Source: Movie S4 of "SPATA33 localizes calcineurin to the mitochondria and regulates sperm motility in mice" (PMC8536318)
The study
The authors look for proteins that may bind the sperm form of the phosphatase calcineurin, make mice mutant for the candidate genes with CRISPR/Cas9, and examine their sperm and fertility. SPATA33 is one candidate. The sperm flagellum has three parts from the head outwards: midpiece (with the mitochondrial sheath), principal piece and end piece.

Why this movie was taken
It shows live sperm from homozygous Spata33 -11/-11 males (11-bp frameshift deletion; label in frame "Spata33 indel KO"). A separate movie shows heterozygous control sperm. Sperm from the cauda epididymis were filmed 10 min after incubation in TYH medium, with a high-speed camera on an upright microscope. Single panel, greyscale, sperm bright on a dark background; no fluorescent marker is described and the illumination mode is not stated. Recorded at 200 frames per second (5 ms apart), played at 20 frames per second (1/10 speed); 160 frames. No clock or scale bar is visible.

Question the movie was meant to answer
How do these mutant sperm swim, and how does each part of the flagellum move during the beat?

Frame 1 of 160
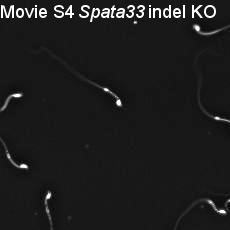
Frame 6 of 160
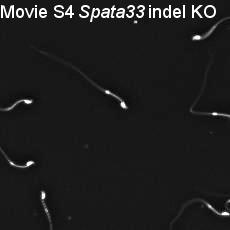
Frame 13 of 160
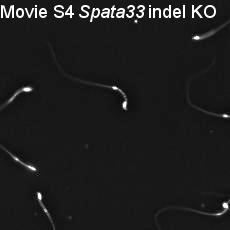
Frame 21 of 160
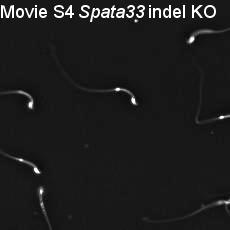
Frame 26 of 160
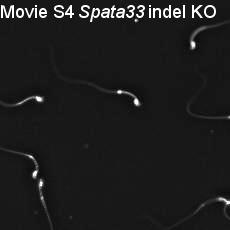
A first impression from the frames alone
Each half-roll reverses the turning direction, and cells turn toward the convex (hook) side of the midpiece, not the way the head is deflected. Seen: while the central midpiece deflects the head one way (to about frame 47), its head-to-tail axis rotates steadily the opposite way, from roughly 35° tilted to about 10° (by eye). After the roll the axis turns back to about 25-27° by frames 98-105. After the next roll it turns again to under 10° by frame 146. The axis may begin turning back after the last roll. The upper left cell fits: its heading climbs before its single roll near frame 76 and levels, then dips, afterwards. Inference: the mutant is a built-in curved swimmer, and rolling averages the curve into a zigzag. Because the turn opposes the head's deflection, the counter-curved principal piece probably sets the steering and the fixed midpiece does not act as a rudder. A cell that cannot roll, for example at a surface or in viscous fluid, should then circle. The notes treat rolling only as something that hides the defect. Here it may partly compensate for it.

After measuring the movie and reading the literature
Mouse sperm reverse their turn at each roll
In two of three sperm measured in this movie of mice lacking SPATA33, each apparent roll reverses the way the body turns, and the turn goes away from the side to which the front part bends the head; sperm with normal SPATA33 show the same link, and turning reversals at rolls are already known in mouse sperm.

What could not be tested comes first. No movie shows which face of the head is up, so "roll" is inferred from the midpiece bend changing sign. Nothing here manipulates rolling or separates midpiece from principal piece, so cause and compensation are untested.

The reader saw the central Spata33-null sperm turn one way, flip, then turn back, each turn opposing the way its midpiece bends the head. Tracing confirms this for that cell: its axis went from -36 to about -10 degrees, to -28, then to -8. Bend crossed zero at frames 47, 100 and 145, and the axis reversed at 53, 102 and 152; correlation -0.97. A second S4 cell, upper right, agrees over frames 90-158 with a long arc (-0.99) but only weakly with shorter ones. The upper-left cell, offered as the second case, fails: most of its tail is out of frame and before its roll it turned the wrong way. So the claim stands in 2 of 3 S4 cells.

The other movies change its meaning. Reversals accompany bend sign changes in 12 of 14 events in mutants and 11 of 11 in heterozygous and wild-type controls; turn opposes bend in 17 of 20 and 13 of 15 intervals. The Tex43 movie is mixed: 2 of 8 reversals, though 9 of 10 intervals are opposed, and its tracks overlap. The event window is generous, and three of eight cells did not pass the surrogate test. Controls turn about as fast as mutants. The large bend that makes the central cell striking is not seen in the two S6 cells with the same measurement. The link therefore belongs to these mouse sperm generally, not to the mutation.

Turning has the sign of the principal-piece bend, as the reader proposed, but that bend mirrors the midpiece bend, so which one steers is open. "Turning" also means the body axis: the path follows it only loosely.

One S6 mutant whose bend kept its sign turned 86 degrees in half a second, as a non-rolling curved swimmer should; cells with flexible midpieces made comparable one-way turns. Rolling may help the mutant, but no more than it helps the controls, on this evidence.

The paper reports stiffness and speed; I found no turning or rolling in the passages and figures examined. The principle is published for mouse sperm (PMC4354980) and, with suppressed rolling, for bull sperm (PMC8387022). What is left is small: the sign of turning relative to the midpiece, and its occurrence in a Spata33 mutant.

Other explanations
1) Mutant-specific curving from the stiff midpiece. For: the central cell has the largest smoothed bend (SD 34 deg; controls 8-22). Against: S6 mutants (16, 21) lie within the control range; controls show the same sign in 11 of 11 reversals; RMS turning 88-185 deg/s in mutants, 84-171 in controls. About 8%. 2) Principal piece steers and midpiece is no rudder. For: turn has the sign of the principal-piece bend (r +0.88 to +0.99 in all 84-px fits of). Against: S6 cell D gave +0.09 with a 44-px arc; the two bends are almost mirror images, so cause cannot be assigned; needs modelling or independent manipulation, not possible here. About 50%. 3) Smooth helical swimming seen in projection instead of discrete flips: bend and axis of the central cell look nearly sinusoidal. Not exclusive; about 45%. 4) Flow or drift: specks nearly still, and cells follow their own bends. About 2%. 5) Measurement coupling or beat leakage: principal-piece-only axis keeps the sign in 8 of 8 cells (-0.75 to -0.99), but short arcs weaken it strongly, to -0.17. About 6%.

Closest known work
Nearest: PMC4354980 (opened), free-swimming mouse sperm. Same: circling direction follows which face is up (>50 cells, no exception); sparse rolling reverses the turn and the next roll reverses it back; regular rolling gives a linear mean path despite an asymmetric beat. Differs: no calcineurin-pathway mutant; no midpiece-versus-turn sign in the passages read. PMC8387022 (opened), bull sperm with midpiece consistently bent to one side circle; rolling gives progression; viscosity, viscoelasticity or tethering stops rolling. That is the reader's prediction, in another species. PMC11809349 (opened): simulations, rotation makes asymmetric beats progressive. PMC7136151 (opened): Kif9 mutant mouse sperm, mostly pro-hook bends and circular tracks; other gene, and no roll result in the passages read. Not opened: PMC8249298, PMC6023239. Left as new: the sign of the turn relative to the midpiece, and its presence in Spata33 mutants.

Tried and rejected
Upper-left cell as second case: not confirmed. Lower-left S4 cell: track lost after collision. S3 left cell: too few usable frames. Head-velocity direction as heading: misleading, since the head swings sideways as the bend changes sign; flagellum centroid used instead. Short 44-px arcs give -0.17 to -0.91. Mutant-specific effect: rejected by S3 and S5. Checks failed and were redone (20, 21, 23; 39). Beat frequencies in a check not used.

